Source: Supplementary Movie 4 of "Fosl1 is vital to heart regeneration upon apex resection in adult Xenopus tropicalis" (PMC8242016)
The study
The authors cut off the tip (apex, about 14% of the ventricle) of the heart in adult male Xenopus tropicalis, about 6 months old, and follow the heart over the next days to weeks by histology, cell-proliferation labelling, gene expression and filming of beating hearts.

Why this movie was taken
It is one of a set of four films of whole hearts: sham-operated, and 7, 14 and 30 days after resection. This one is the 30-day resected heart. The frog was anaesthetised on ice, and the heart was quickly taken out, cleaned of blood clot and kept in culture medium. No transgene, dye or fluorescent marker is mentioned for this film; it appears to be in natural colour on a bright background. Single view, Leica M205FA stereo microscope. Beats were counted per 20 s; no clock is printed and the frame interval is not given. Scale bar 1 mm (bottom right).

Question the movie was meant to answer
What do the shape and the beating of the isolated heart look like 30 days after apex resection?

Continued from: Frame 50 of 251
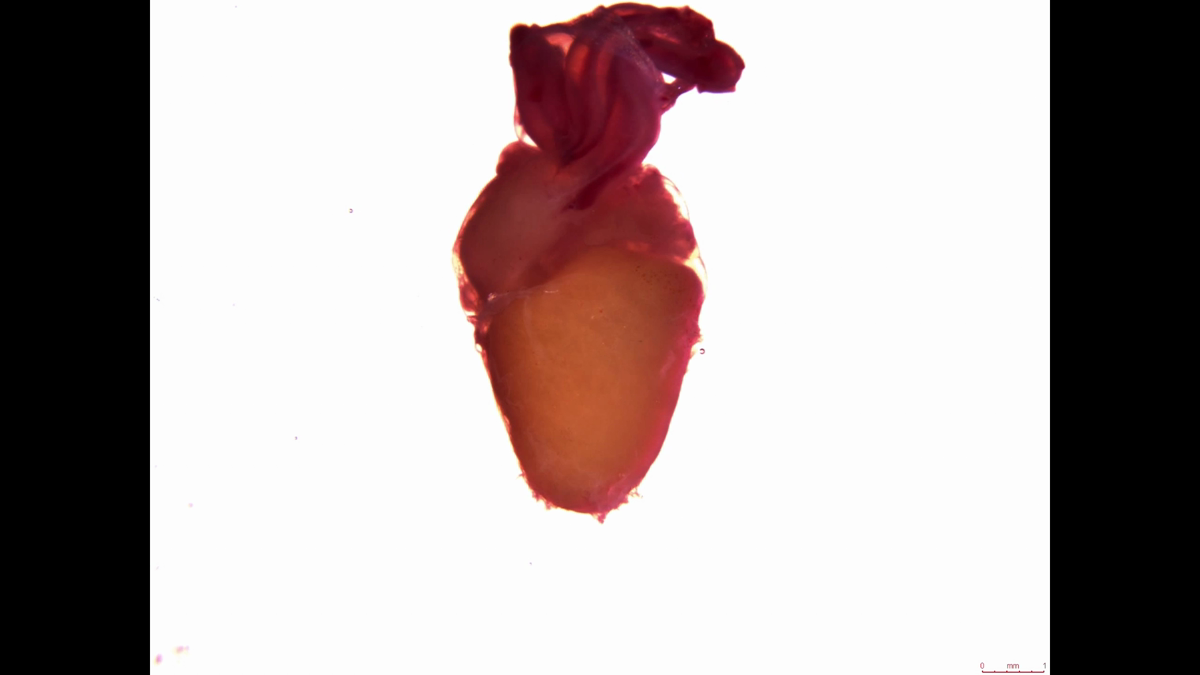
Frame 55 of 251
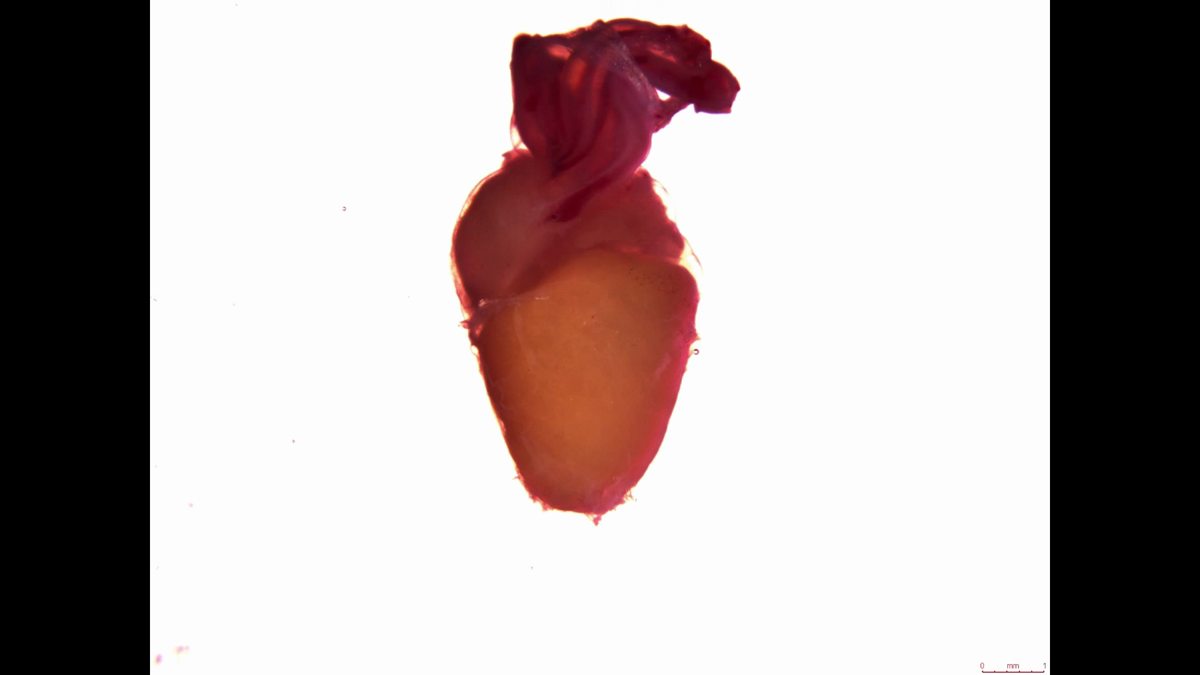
The heart enters its fourth cycle: the outflow tract shortens or sinks first, then the atria contract while the ventricle stays relaxed. By mid-interval the arterial arches have already sunk and the larger atrium's shoulder is still round; only then does that shoulder flatten and both atria draw in from their membranes. This atrial contraction again falls about 15 frames after the last, supporting steady pacemaking above the ventricle.

The arches sink by about 0.3 mm in all, at a similar pace before and during atrial contraction. The conus base slides obliquely by about 0.2 mm beyond the shared sway. Late contraction of conus muscle would explain this early start, though arterial recoil is still possible.

The ventricle keeps its length, and its lower half widens only about 0.05 mm, before the atria contract and not during it, so any atrial filling is small. The groove beside the larger atrium drops by about 0.1 mm, more than the opposite base edge, probably slight rocking. The closed apex is at rest and untested here.

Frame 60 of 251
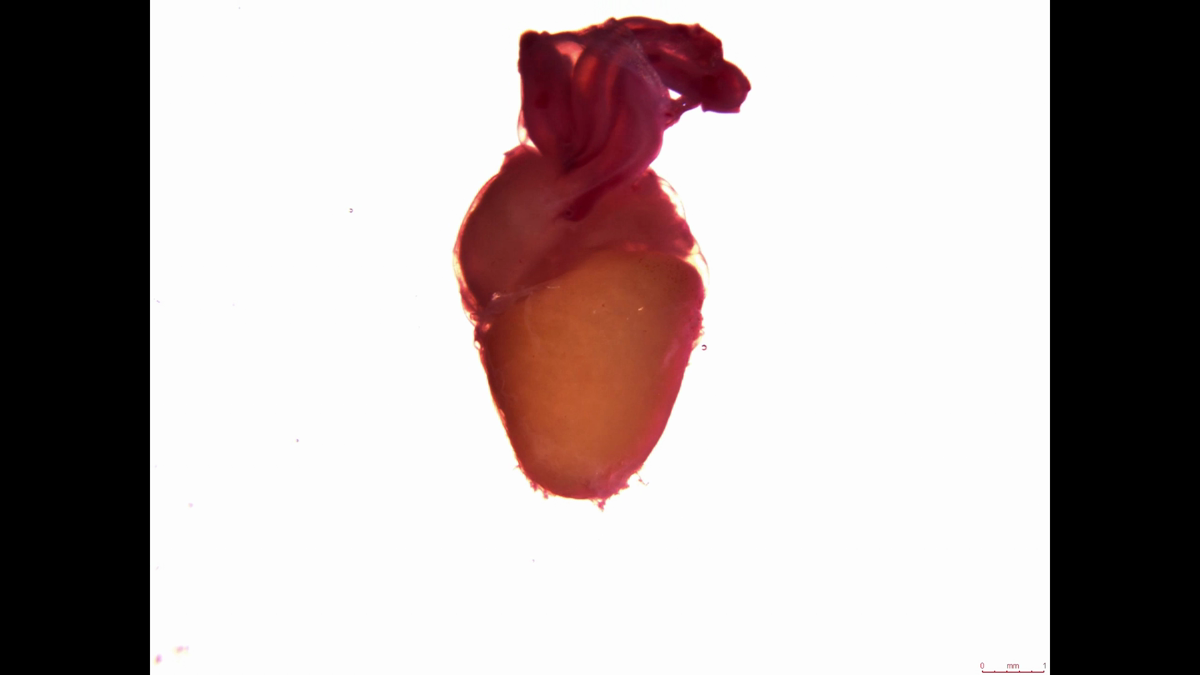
The ventricle contracts a fourth time, and its delay after the atria shows clearly here. The atria had already drawn in at the start, yet in the next distinct picture the ventricle is still long, its tip lifted by no more than about 0.05 mm; by the one after it has shortened. This fits slow conduction through the atrioventricular junction, then rapid spread through the ventricular muscle. It comes about 15 frames after the third contraction. Because each picture is held for two or three frames, the delay cannot be timed more finely in this beat.

The repaired tip rises by 0.2–0.25 mm. The groove beside the larger atrium lifts by roughly 0.1 mm, while the opposite base edge rises about 0.05 mm, so some of the tip's travel is again tilting. True shortening is nearer 0.1–0.2 mm, and the lower half thickens by about 0.1 mm. The upper side wall puckers as before. The apex follows without bulging or obvious lag, which still fits either muscle or compliant scar.

The arterial arches sink another 0.1 mm before the ventricle contracts, then rise and part as it shortens, supporting ejection or an upward push. The larger atrium has only begun to round out again.

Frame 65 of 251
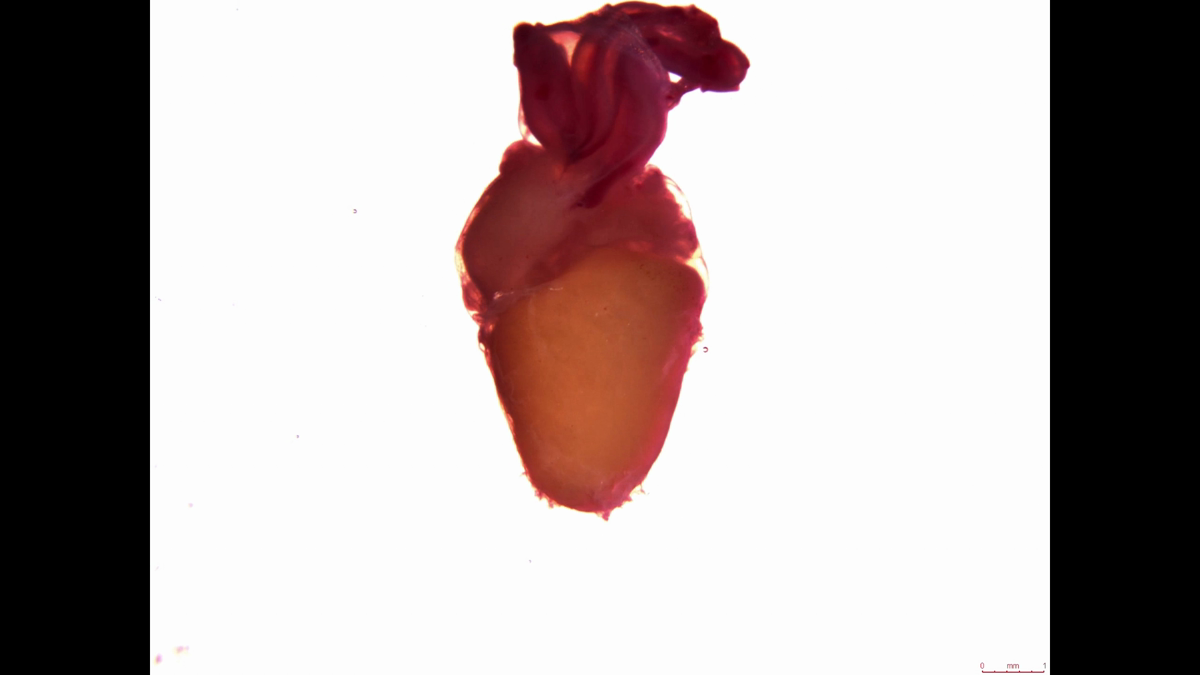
The ventricle relaxes after its fourth contraction, and the heart recovers in sequence: the atria begin first, the ventricle later. The larger atrium's upper shoulder rounds out while the ventricle is still short. The repaired tip stays up at first, then drops by almost 0.2 mm between one distinct picture and the next, so the muscle seems to hold tension briefly and then release it quickly.

The groove beside the larger atrium hardly moves, and the opposite base edge drops by about 0.05 mm. This lengthening is therefore mostly real relaxation with little rocking. The lower half narrows by nearly 0.2 mm, or about 6%, as the ventricle lengthens, so elastic recoil to a slimmer shape probably dominates over filling, though slight rotation could add to it.

The arterial arches rise by about 0.1 mm before the tip moves and about 0.2 mm more during its descent, with the conus base following. Late ejection fits only the first part; conus relaxation is likelier for the rest.

The closed apex returns smoothly without bulging, as muscle or compliant scar would.

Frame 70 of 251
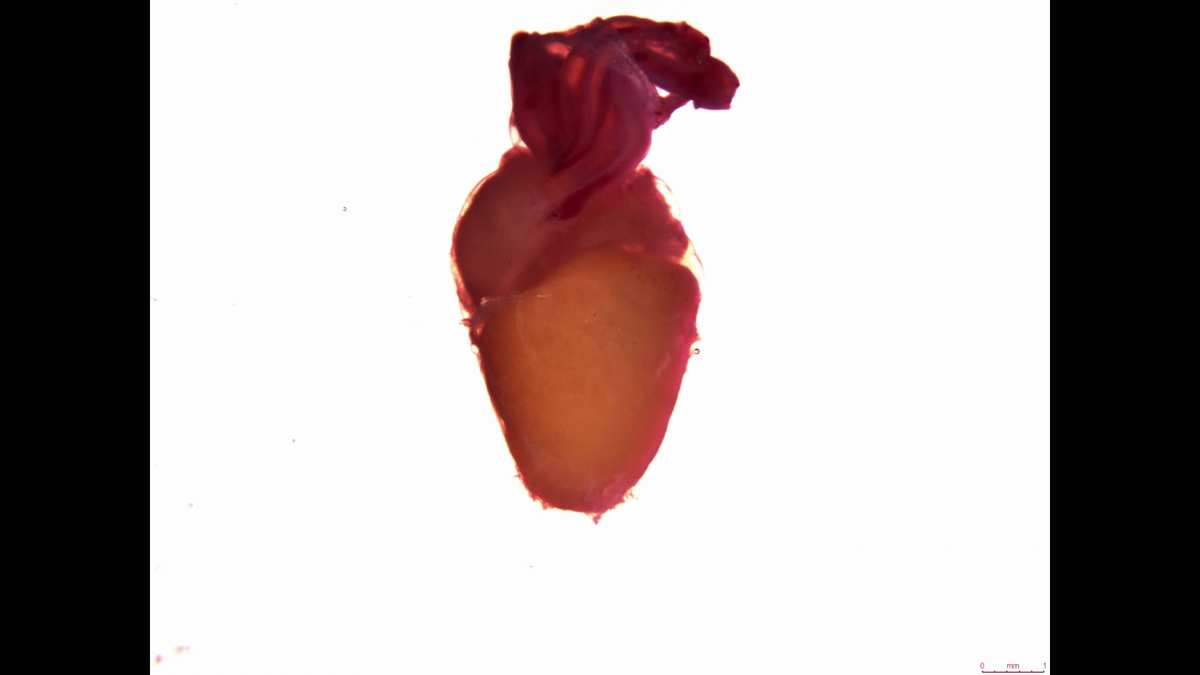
The outflow tract shortens or folds for the fifth time in the film, and the atria begin drawing in while the ventricle stays relaxed. The base of the conus moves first, sliding obliquely by about 0.15 mm beyond the shared sway while both atria are still round. The arterial arches sink by almost 0.3 mm, with only about 0.05 mm of that early and the rest later, and the gap between them narrows. The conus muscle is probably shortening, although recoil of the arteries could pull on it.

The larger atrium's shoulder separates slightly from its membrane, and the smaller atrium pulls further from the ventricular shoulder, both late in the interval. Outflow movement therefore again leads atrial contraction. The similar state 15 frames earlier fits steady pacemaking.

The ventricle's lower half widens by about 0.1 mm, or 3%, mostly before the atria draw in, which fits passive filling or the end of relaxation, with rotation as an alternative. The groove beside the larger atrium drops by about 0.1 mm while the closed, rounded apex descends only about 0.03 mm, so the ventricle tilts a little and the apex is not tested.

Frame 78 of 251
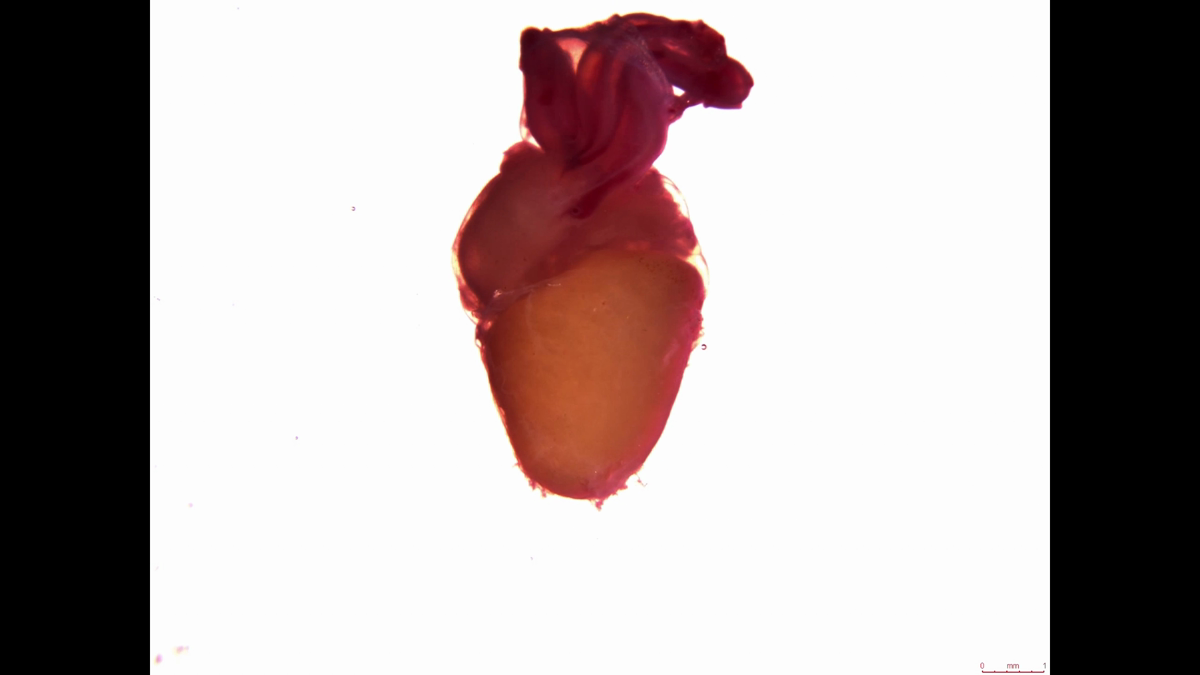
The ventricle contracts for the fifth time, again after the atria and about 15 frames after the previous contraction, so pacemaking and atrioventricular conduction remain regular. The smaller atrium draws away from the ventricular shoulder while the ventricle is still long. The repaired tip first dips slightly, then rises by over 0.2 mm between one distinct picture and the next and stays up. This quick shortening followed by a hold suggests near-synchronous activation of the ventricular muscle, then sustained tension.

The groove beside the larger atrium rises too, by about 0.15 mm, while the opposite base edge barely moves, so part of the tip's travel is again tilting. The side wall puckers as before, and the apex rises as one smooth, closed cap, without bulging, which still fits either muscle or compliant scar.

The arterial arches begin rising as the ventricle shortens but part mainly during the hold. Continued ejection could spread them, although the flow itself is not visible. During the hold the smaller atrium is round again and the larger atrium's shoulder has begun to round out, so the atria are relaxing while the ventricle is still contracted.

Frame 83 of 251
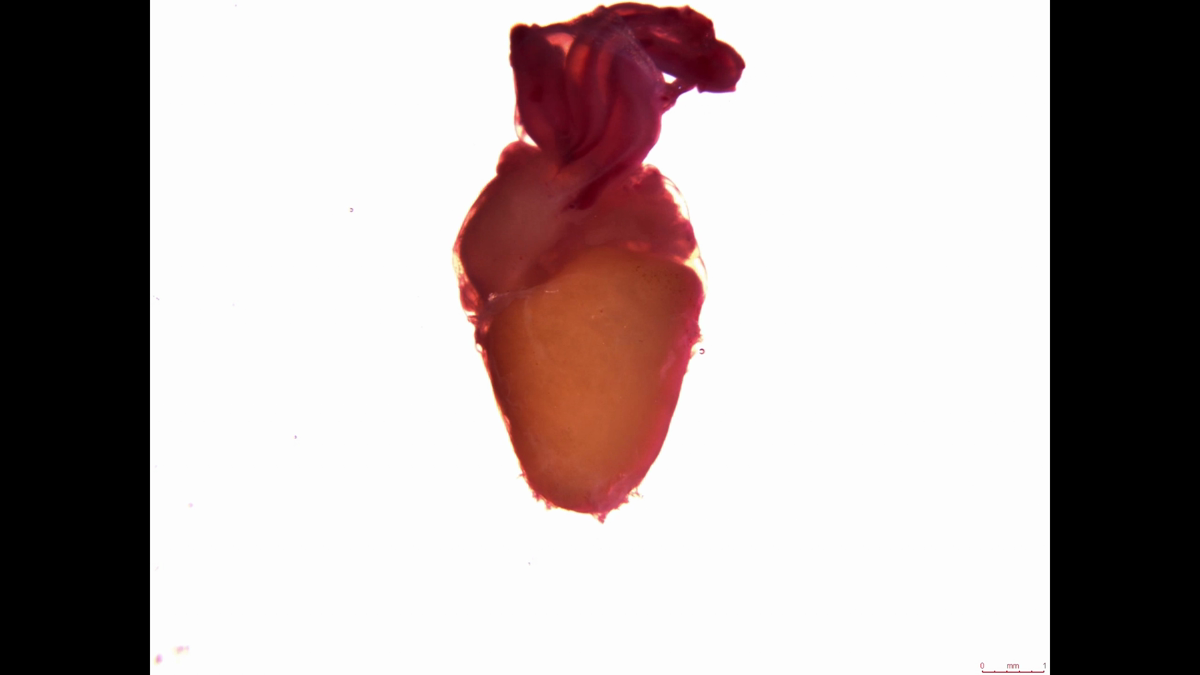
The ventricle relaxes after its fifth contraction, and the outflow tract finishes recovering first. The arterial arches rise by almost 0.25 mm by the next distinct picture and then hold, whereas the repaired tip is only a little over halfway through its 0.2 mm descent by then. The conus base also rises early, by 0.1–0.15 mm. This suggests that conus muscle lengthens, or the outflow tract swings back, while ventricular tension is still falling. Late ejection could add only to the early part.

The groove beside the larger atrium drops by just under 0.1 mm and the ventricular base opposite by about 0.05 mm, so the ventricle settles slightly as it lengthens. Its lower half becomes about 0.13 mm narrower and more tapered, which favours elastic recoil over filling. The smaller atrium stays round, so its wider gap to the ventricular shoulder is more likely stretch than emptying.

The closed apex returns smoothly, without bulging, for the fifth time. Such consistency shows a mechanically sound repair, but still does not identify it as muscle or compliant scar.

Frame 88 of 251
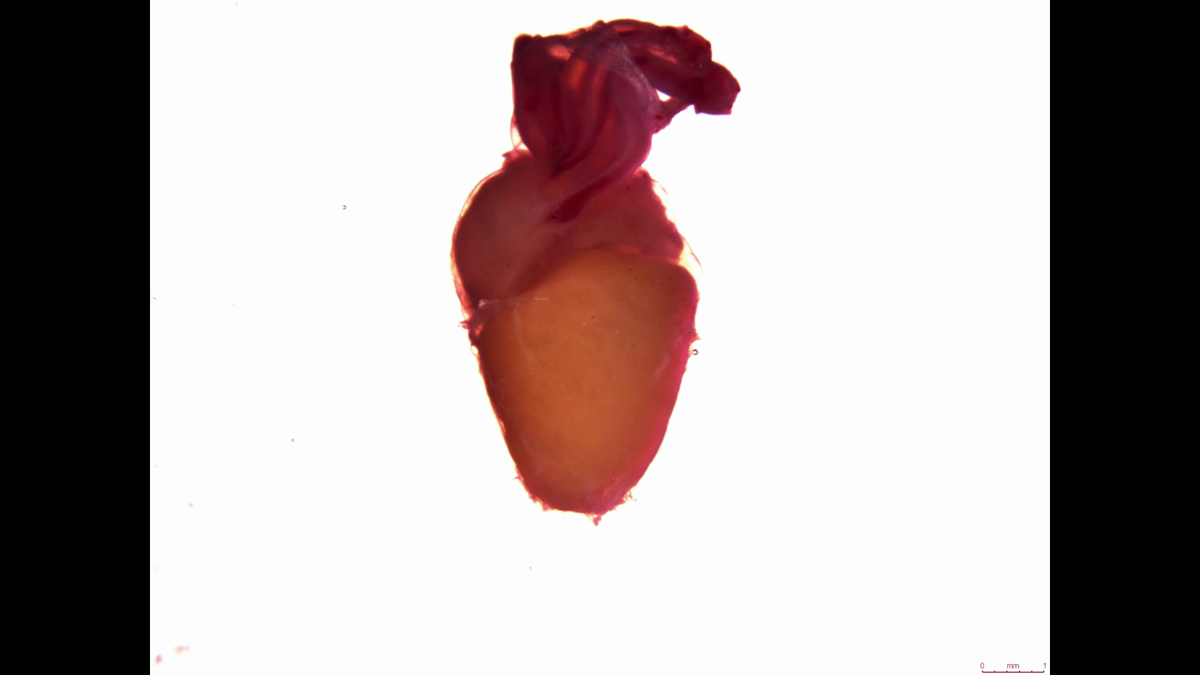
The heart enters its sixth cycle in the usual order: the outflow tract moves first, then the atria contract while the ventricle stays relaxed. The arterial arches sink by just over 0.1 mm and the conus base slides obliquely by about 0.1 mm beyond the shared sway while the larger atrium's shoulder is still round. Only afterward does that shoulder flatten and the wall pull away from its membrane. The smaller atrium draws in too, widening its gap to the ventricular shoulder.

Atrial contraction therefore cannot start the outflow movement. Conus muscle shortening late in the previous beat fits best, though arterial recoil could contribute. The arches sink about 0.2 mm further as the atria contract, so atrial pull may add to it.

The groove beside the larger atrium drops by about 0.1 mm, while the opposite base edge and the tip barely move. This is probably atrial tugging or slight rocking. The ventricle's lower half widens by only about 0.05 mm, before the atria contract, so they add no visible filling. Its closed apex is at rest, untested.

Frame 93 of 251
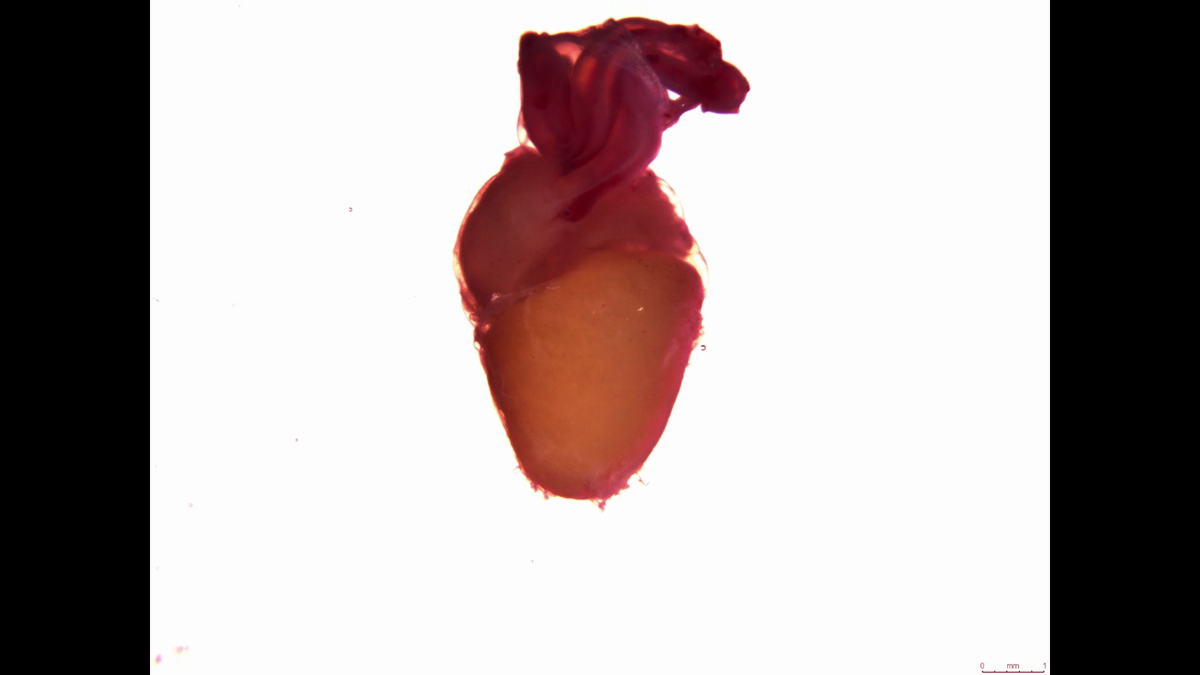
The ventricle contracts for the sixth time, after the atria, and again about 15 frames after its previous contraction, so conduction from atria to ventricle has not dropped a beat so far. Both atria are already drawn in, and the larger one pulls slightly further from its membrane, while the repaired tip stays nearly still. This fits atrioventricular delay. By the next distinct picture the tip has risen by 0.2–0.25 mm.

The groove beside the larger atrium lifts by 0.1–0.15 mm and the opposite base edge by about 0.05 mm, so true shortening is probably 0.1–0.2 mm, mixed with tilting. The lower half thickens by just under 0.1 mm instead of narrowing. The upper side wall puckers again. The apex keeps its closed, rounded cap without bulging, which still fits muscle or compliant scar.

The arterial arches sink a little further, by less than 0.1 mm, before ventricular contraction, then rise by slightly more and part a little as it shortens. That reversal again supports ejection or an upward push. The larger atrium has not visibly refilled.

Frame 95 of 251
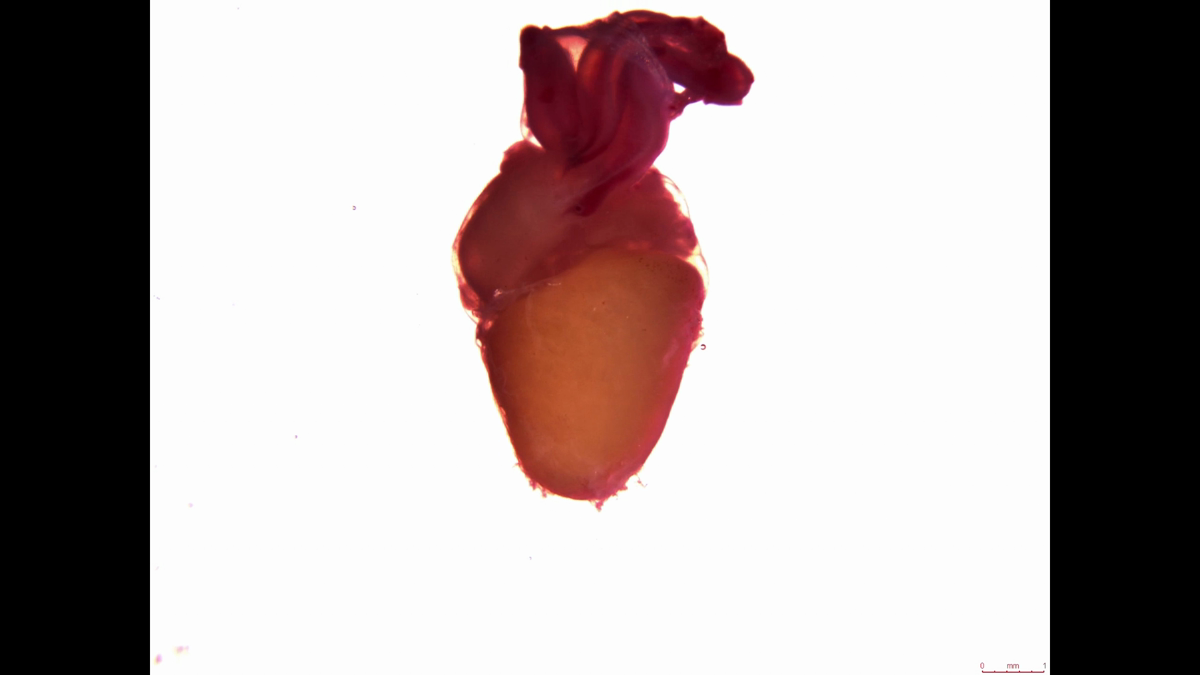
The ventricle holds its sixth contraction while the outflow tract recovers, so the two are again out of step. The repaired tip stays raised, and the side wall remains puckered. The groove beside the larger atrium lifts by only about 0.05 mm, hardly more than free bath particles, so ventricular tension is probably being sustained with little further shortening.

The arterial arches rise by 0.1–0.15 mm and part slightly, while the conus base slides obliquely away from the larger atrium by about 0.15 mm. The ventricle has barely moved, so a fresh push from its shortening is unlikely. Continued ejection or early lengthening of conus muscle fits better, with swing of the outflow tract as an alternative.

The larger atrium's upper shoulder starts to round out, probably as atrial relaxation begins during ventricular contraction, as in earlier beats. The closed apex keeps its rounded shape without bulging during the hold, so it resists whatever load is present, as either muscle or scar could.

